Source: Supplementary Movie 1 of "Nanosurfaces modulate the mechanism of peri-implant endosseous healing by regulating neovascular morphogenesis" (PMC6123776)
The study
The authors fit a cross-shaped titanium implant (4 mm wide, 0.5 mm thick, with a 2 mm central hole and four cut-outs) into a hole drilled in the skull of living C57BL6 mice, under a glass window. They image the healing site repeatedly from day 3 to day 42 and compare machined implants with implants carrying added micro- and nanoscale surface texture.

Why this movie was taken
It is a live view of the vessels around the implant, in an anaesthetised 11-week-old mouse. Green is FITC-dextran (2 MDa) injected into the tail vein; it labels the blood plasma inside vessels connected to the circulation, and can leak from immature ones. The text cites the movie for vessels on the top flat surface of the implant. The description says confocal fluorescence microscope. Single panel, no labels. Implant type, day after surgery, frame interval and scale are not stated, and no structure in the frames is identified.

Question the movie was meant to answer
How are the labelled vessels around the implant arranged and connected, and does blood move through them, and if so in which directions?

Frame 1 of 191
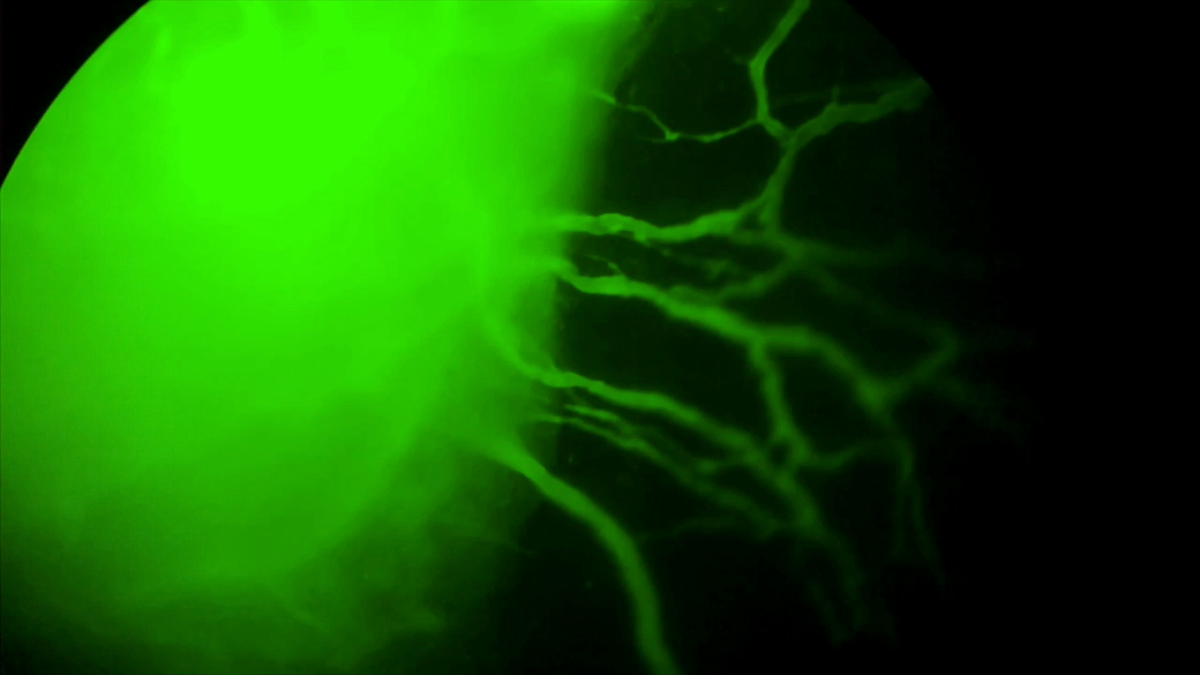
Healing tissue around a titanium implant in the skull is supplied by a network of blood vessels, and this network is already connected to the mouse's circulation, because tail-vein FITC-dextran has filled it. After bone injury, endothelial cells generally sprout from surviving vessels, form lumens and fuse into loops. Blood pressure then drives flow through those loops, and flow helps decide which branches widen and which regress. The 2 MDa dextran is too large to cross a mature vessel wall readily, so it marks plasma, while red cells exclude it and can appear as moving dark gaps.

Here several vessels leave a broad, bright region roughly side by side and extend over a dark area, which is probably the flat top of the implant. Farther out they fork and rejoin through cross-links, giving blood alternative routes, while one wide, smooth vessel runs separately with no obvious branches. Some thin, irregular branches look like immature capillaries, though shape alone cannot prove it. The bright region could be leaked dextran, dense vessels out of focus, or both; its saturated signal hides any vessels within.

Filling shows that plasma has reached these lumens, but one still frame cannot show whether blood is moving now, or which way. Nor can it separate arterioles from venules. The following frames can test flow.

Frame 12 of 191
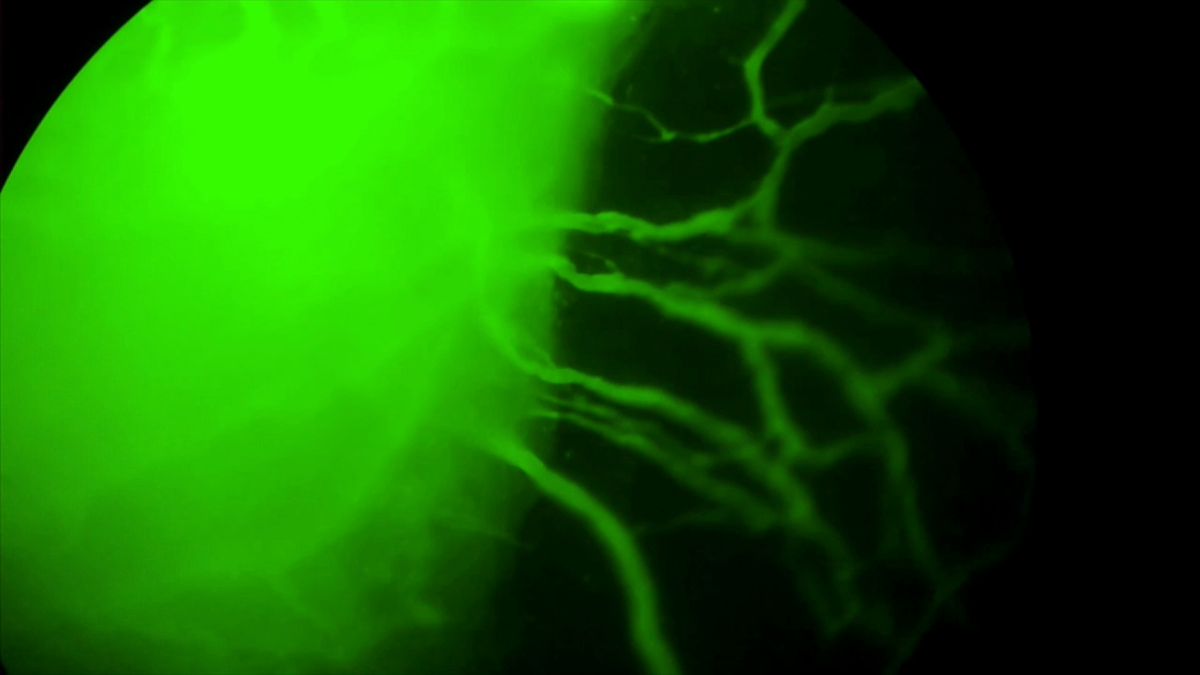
Blood is moving through the vessel network, which keeps its layout over this interval with no visible sprouting, widening or regression. In the upper of the parallel vessels, alternating dark and bright bands, probably cell-rich and plasma-rich blood, travel toward the bright tissue by about three-quarters of the vessel's width per frame. Both branches of that vessel's outer fork also carry bands inward from the field edge. So this vessel returns blood from the outer network to the bright tissue, although its shape alone could suggest that it supplies blood outward.

Thin branches at the far side can be followed farther, and some appear to meet or cross near the edge of the field. The background there brightens too, so these vessels were probably already filled and simply came into better illumination or focus.

One of the parallel vessels can also be traced a little way into the bright region, where it curves toward its neighbours. It may join them as a loop, which qualifies my earlier remark that the glow hides every vessel there. No fresh leakage of the 2 MDa dextran is evident in the spaces between vessels.

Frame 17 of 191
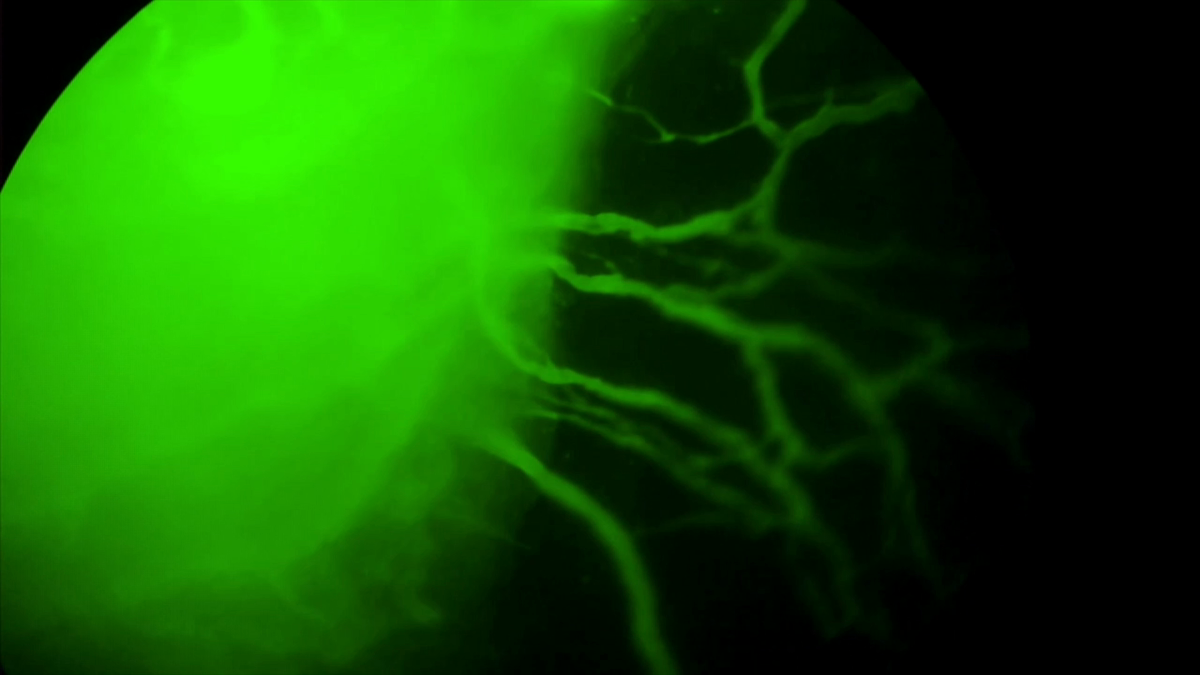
Blood flows both toward and away from the bright tissue. Bands keep moving toward it in the upper vessel and inward along its outer fork, while in two fine strands below the curved vessel they move the other way, out over the dark area. A faint branch leaving the cross-link between the upper two vessels also carries blood outward. The bright tissue therefore both receives and sends blood.

Every main branch, fork and cross-link keeps its course and width. The thin branches at the far edge, which had become easier to follow, fade again, but the tissue background and the glow dim with them. That reversal supports uneven illumination or focus rather than plasma draining from those vessels.

A very thin capillary between the two upper parallel vessels holds dextran in short pieces, and these stay in the same places while the blood beside them moves. It may be a poorly perfused or partly closed lumen, an unfinished sprout, or dextran held by cells; the movie cannot separate these. The dark spaces between vessels show no new leakage.

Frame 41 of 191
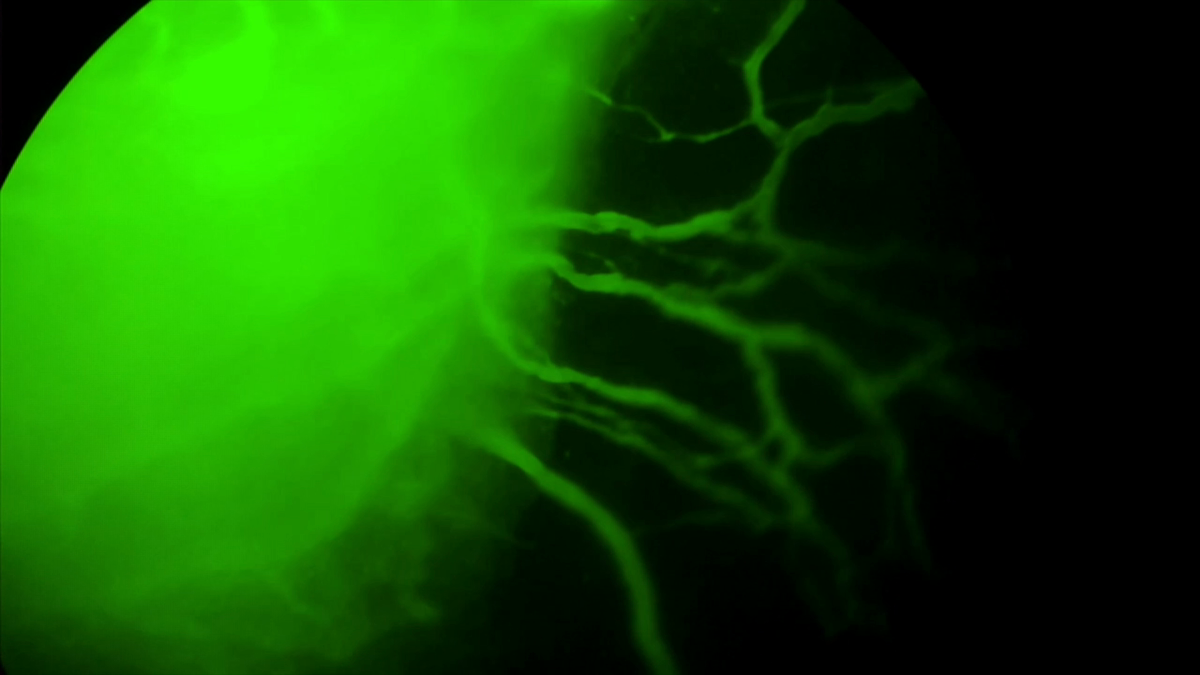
The curved vessel also carries blood toward the bright tissue. Most of its flow is too even to follow, but near frames 30–33 a distinct bright plasma-rich stretch runs down it, covering more than two vessel widths per frame, several times the speed of the upper vessel. The two fine strands below it keep carrying blood the opposite way, out over the dark area.

No vessel sprouts, widens, narrows or drops out. In the very thin capillary between the two upper parallel vessels, the short curved piece beside the lower vessel and the specks near it remain where they were, so this channel gives no sign of flow even though its neighbours are well perfused.

The curved vessel inside the glow can still be followed up toward the roots of the upper pair, consistent with a loop, though the junction is hidden. The far branches dim again together with the background, and the dark spaces show no new leakage.

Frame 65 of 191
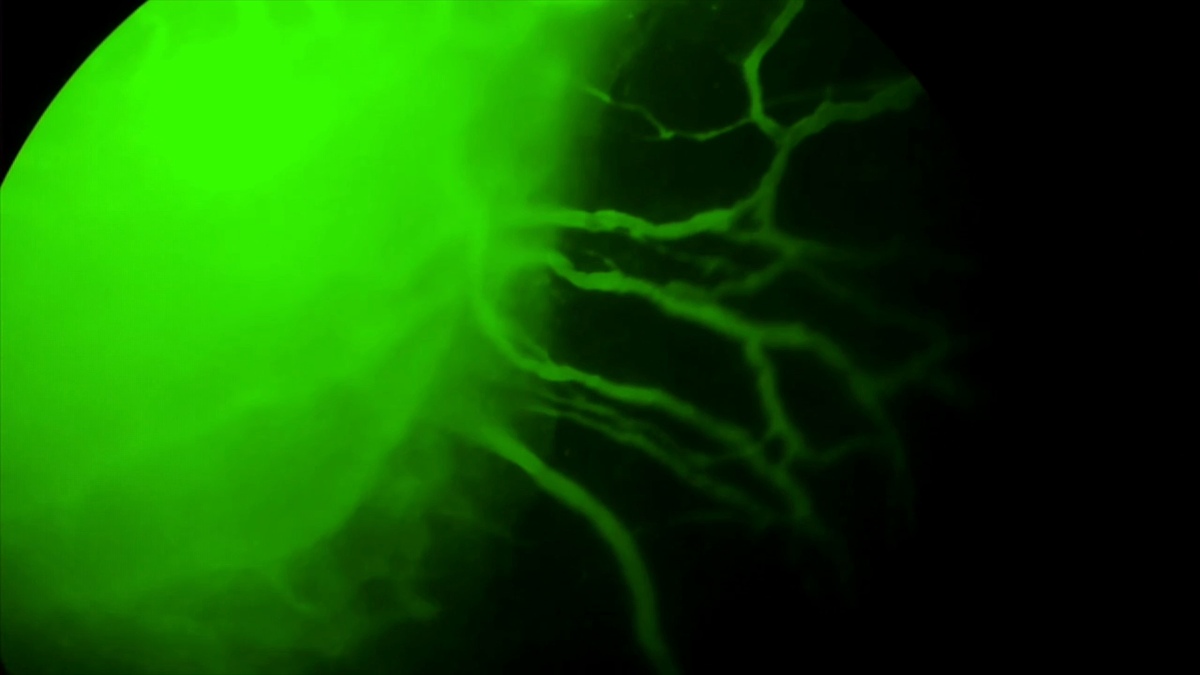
The cross-link region divides the incoming blood. Blood from the upper vessel's outer fork runs down a short stem, where part turns into the upper vessel and part continues through the cross-link into the second parallel vessel. The second vessel, like the upper one, carries it toward the bright tissue.

No vessel sprouts, changes calibre or closes. The bright tissue gains signal and then loses much of it again, while its edge against the dark spaces stays in place. Leaked 2 MDa dextran would clear slowly and tend to spread outward, so this quick reversal points to shifting illumination or focus rather than a burst of leakage. The far branches dim along with the background there, so they have probably not lost plasma.

The root of the second of the upper parallel vessels is now easier to see, arching over inside the glow toward the curved vessel below. That makes a shared trunk or loop among these neighbours more plausible, although the junction itself stays hidden. The thin capillary between the upper pair still holds the same stationary pieces of plasma.

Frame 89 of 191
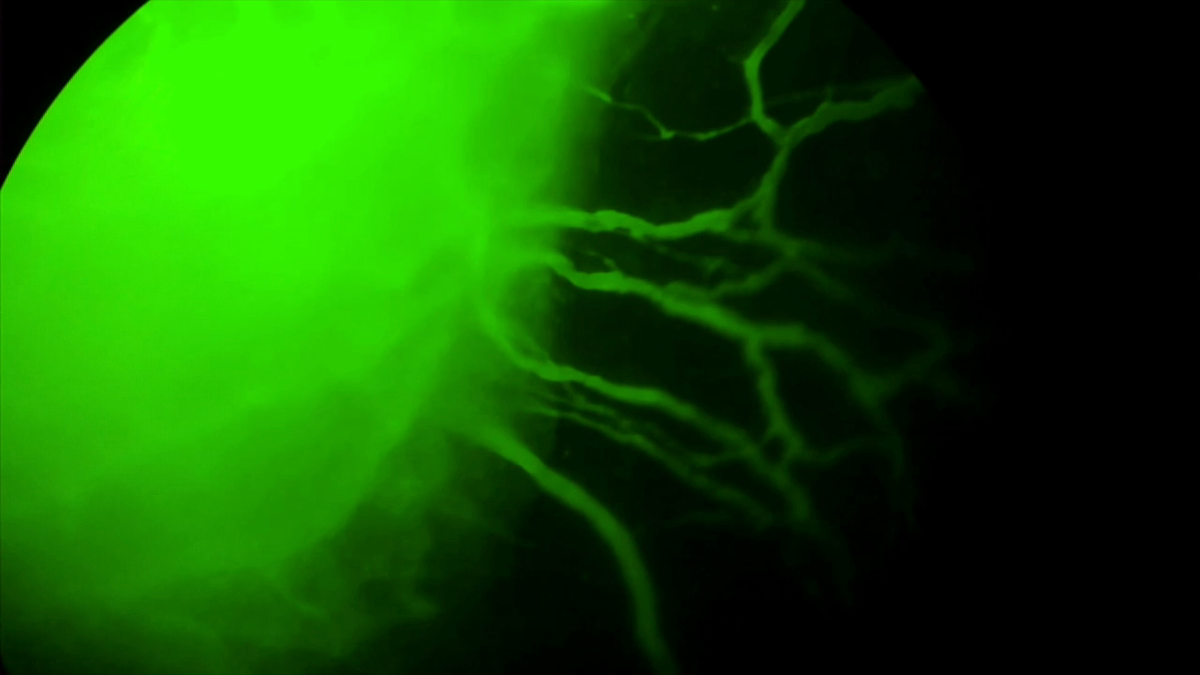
The clearest moving blood is now in the curved vessel. Between about frames 67 and 77, bright plasma-rich stretches, separated by darker cell-rich blood, pass along it one after another toward the bright tissue. Flow elsewhere continues in the same directions, inward from the outer fork through the upper vessel and outward along the fine strands below the curved vessel. No vessel sprouts, changes width or closes. The dextran pieces in the thin capillary between the upper pair stay put, so that channel still shows no flow.

The curved vessel in the glow becomes harder to trace as the surrounding haze brightens. The vessel has not lost plasma, because its continuation over the dark area remains filled and equally wide and its blood is still moving. A fine strand beside this curve appears to rejoin it near the edge of the glow, perhaps a small bypass, although two vessels overlapping in depth would look similar. The dark spaces gain no lasting dextran signal, so there is still no evidence of fresh leakage there.

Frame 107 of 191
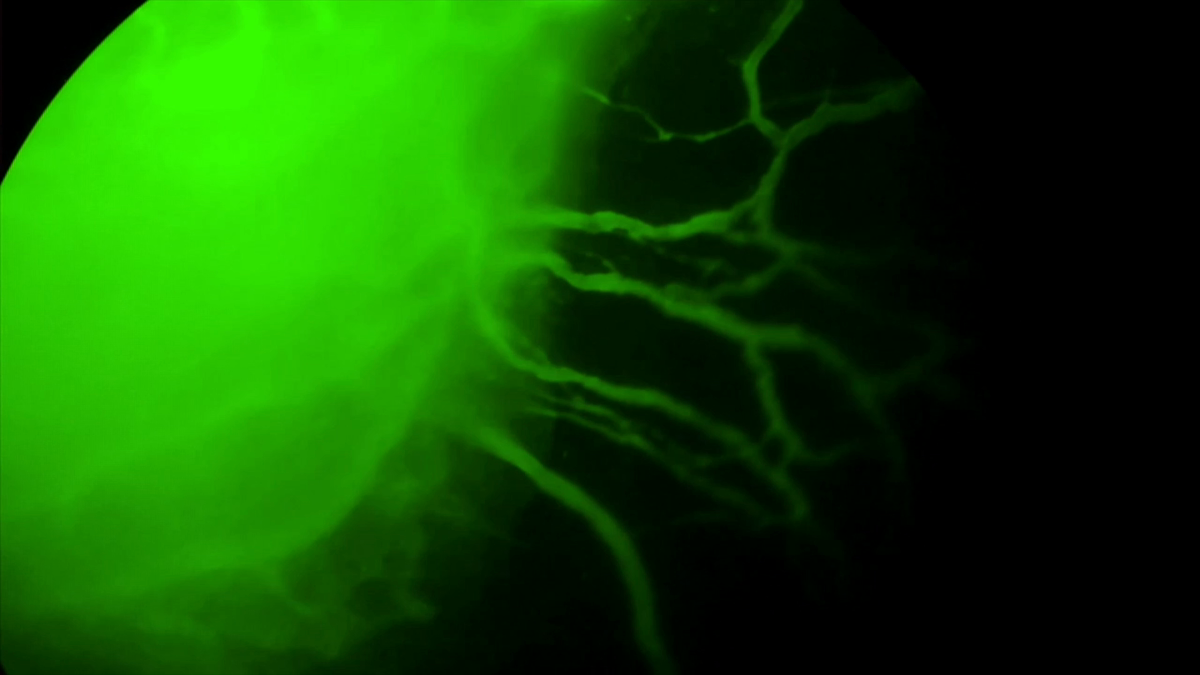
The vessels keep carrying blood along the same routes, and none sprouts, closes or changes width. In the more transverse branch of the upper vessel's outer fork, a bright plasma-rich stretch travels inward from the field edge at roughly one vessel width per frame. The tissue as a whole shifts slightly and returns near frames 91 and 106, probably with the mouse's breathing, which moves tissue in such recordings (PMC3543396). If so, only a breath or two passes here, far too little time for remodelling.

The bright tissue beside them brightens and dims repeatedly without its edge advancing, which again fits varying illumination or focus better than a burst of leakage. As the haze thins, broad bands cross the tissue, and a coarse mesh with dark gaps lies along its lower margin. A uniform pool of leaked dextran would not look like this, so plasma in deeper, out-of-focus vessels probably contributes to the glow, although dextran held between tissue folds could look similar. The curved vessel is also clear again up toward the roots of the upper pair, confirming that it had been hidden by haze.

The thin capillary between that pair keeps the same stationary pieces.

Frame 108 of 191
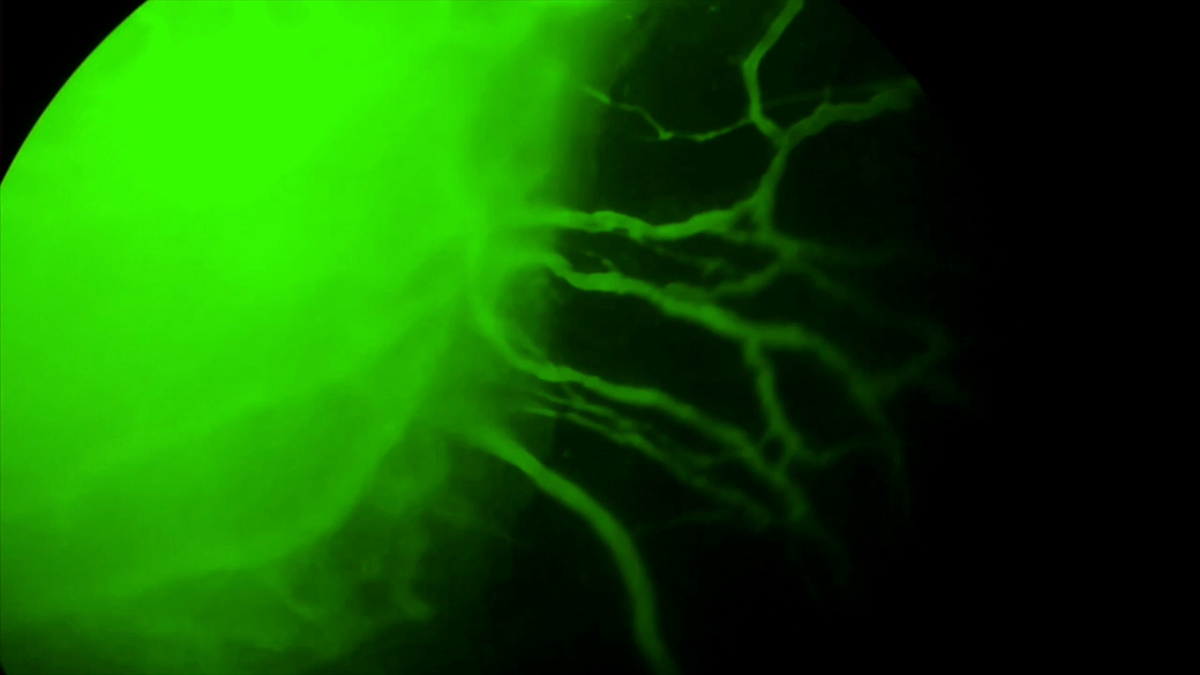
The vessels hold the same layout and calibre across this single-frame step, with plasma still filling every main route. The bright tissue beside them jumps in brightness, while its internal bands and its margin stay in place. Leaking 2 MDa dextran would have to seep through vessel walls and spread, so a near-instant rise over such a broad area again points to illumination or focus. The coarse mesh along the lower margin loses contrast under the added haze, so its vessels, if that is what they are, have probably not emptied.

A faint strand lies between the wide, smooth vessel and the far ends of its neighbours. If it joins both, that vessel is less isolated than I first suggested, but it could simply pass above or below.

Even in one frame, the bands in both branches of the upper vessel's outer fork step inward, so blood keeps arriving from the field edge while the brightness jumps. The pieces in the thin capillary do not move.

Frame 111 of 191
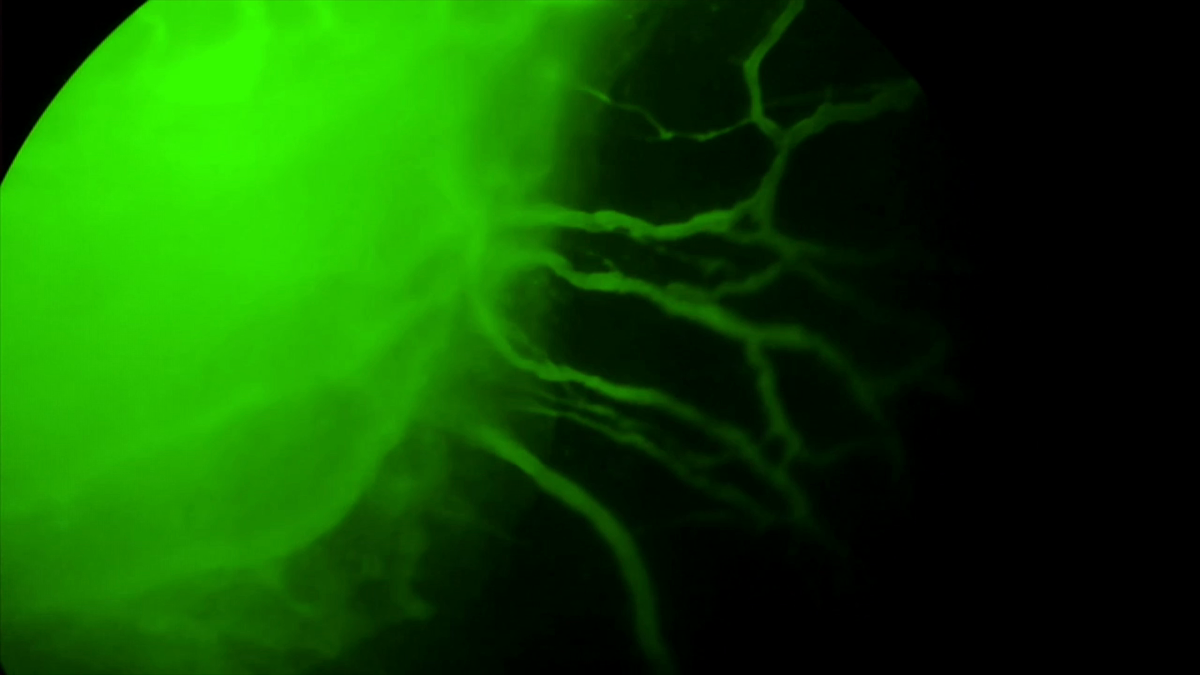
The vessels keep their plasma-filled routes and calibre, while the bright tissue dims over two frames and then holds steady. Leaked 2 MDa dextran could not clear from so broad an area in so few frames, and the neighbouring vessels stay filled, so this again reflects illumination or focus.

The thinner haze shows the roots more clearly. The upper vessel, its arching neighbour and the curved vessel all head for the same small area inside the glow, and diffuse bands in the tissue slant toward it too. Blood in the upper and curved vessels moves toward that area in these frames, and the curved vessel shows it plainly as a bright plasma-rich stretch draws back toward the tissue. This strengthens the case for a shared trunk, and for one that collects blood from these branches, although overlap in depth is still possible.

The thin capillary between the upper pair keeps its short curved piece and specks in the same places, with no sign of flow.

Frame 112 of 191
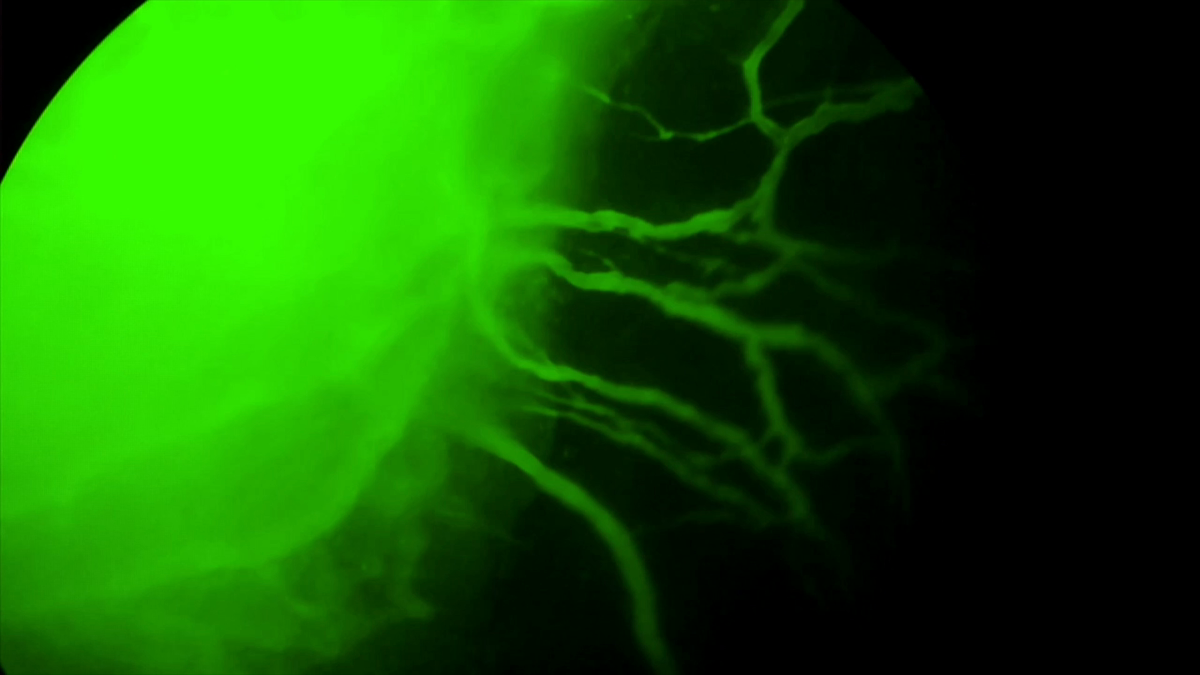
The vessels keep the same routes and calibre across this single-frame step. The glow, the main vessels and the faint far branches all brighten together, so this is illumination or focus rather than new plasma arriving. The trailing end of the bright plasma stretch in the curved vessel has meanwhile moved closer to the tissue.

The extra signal shows how the far network is probably closed. A faint branch leaves the cross-link between the upper two parallel vessels, arcs outward and turns back to meet the second one. This is the branch in which bands have been moving outward, so it probably carries blood from the cross-link around to the second vessel. Farther down, a side branch of that second vessel reaches the curved vessel through a tiny ring, and its bands have been moving from the ring toward the second vessel. A thin link runs from the ring to the second vessel's far end. The ring might be a vessel splitting or two sprouts fused; one view cannot tell.

The pieces in the thin capillary between the upper pair are unchanged.

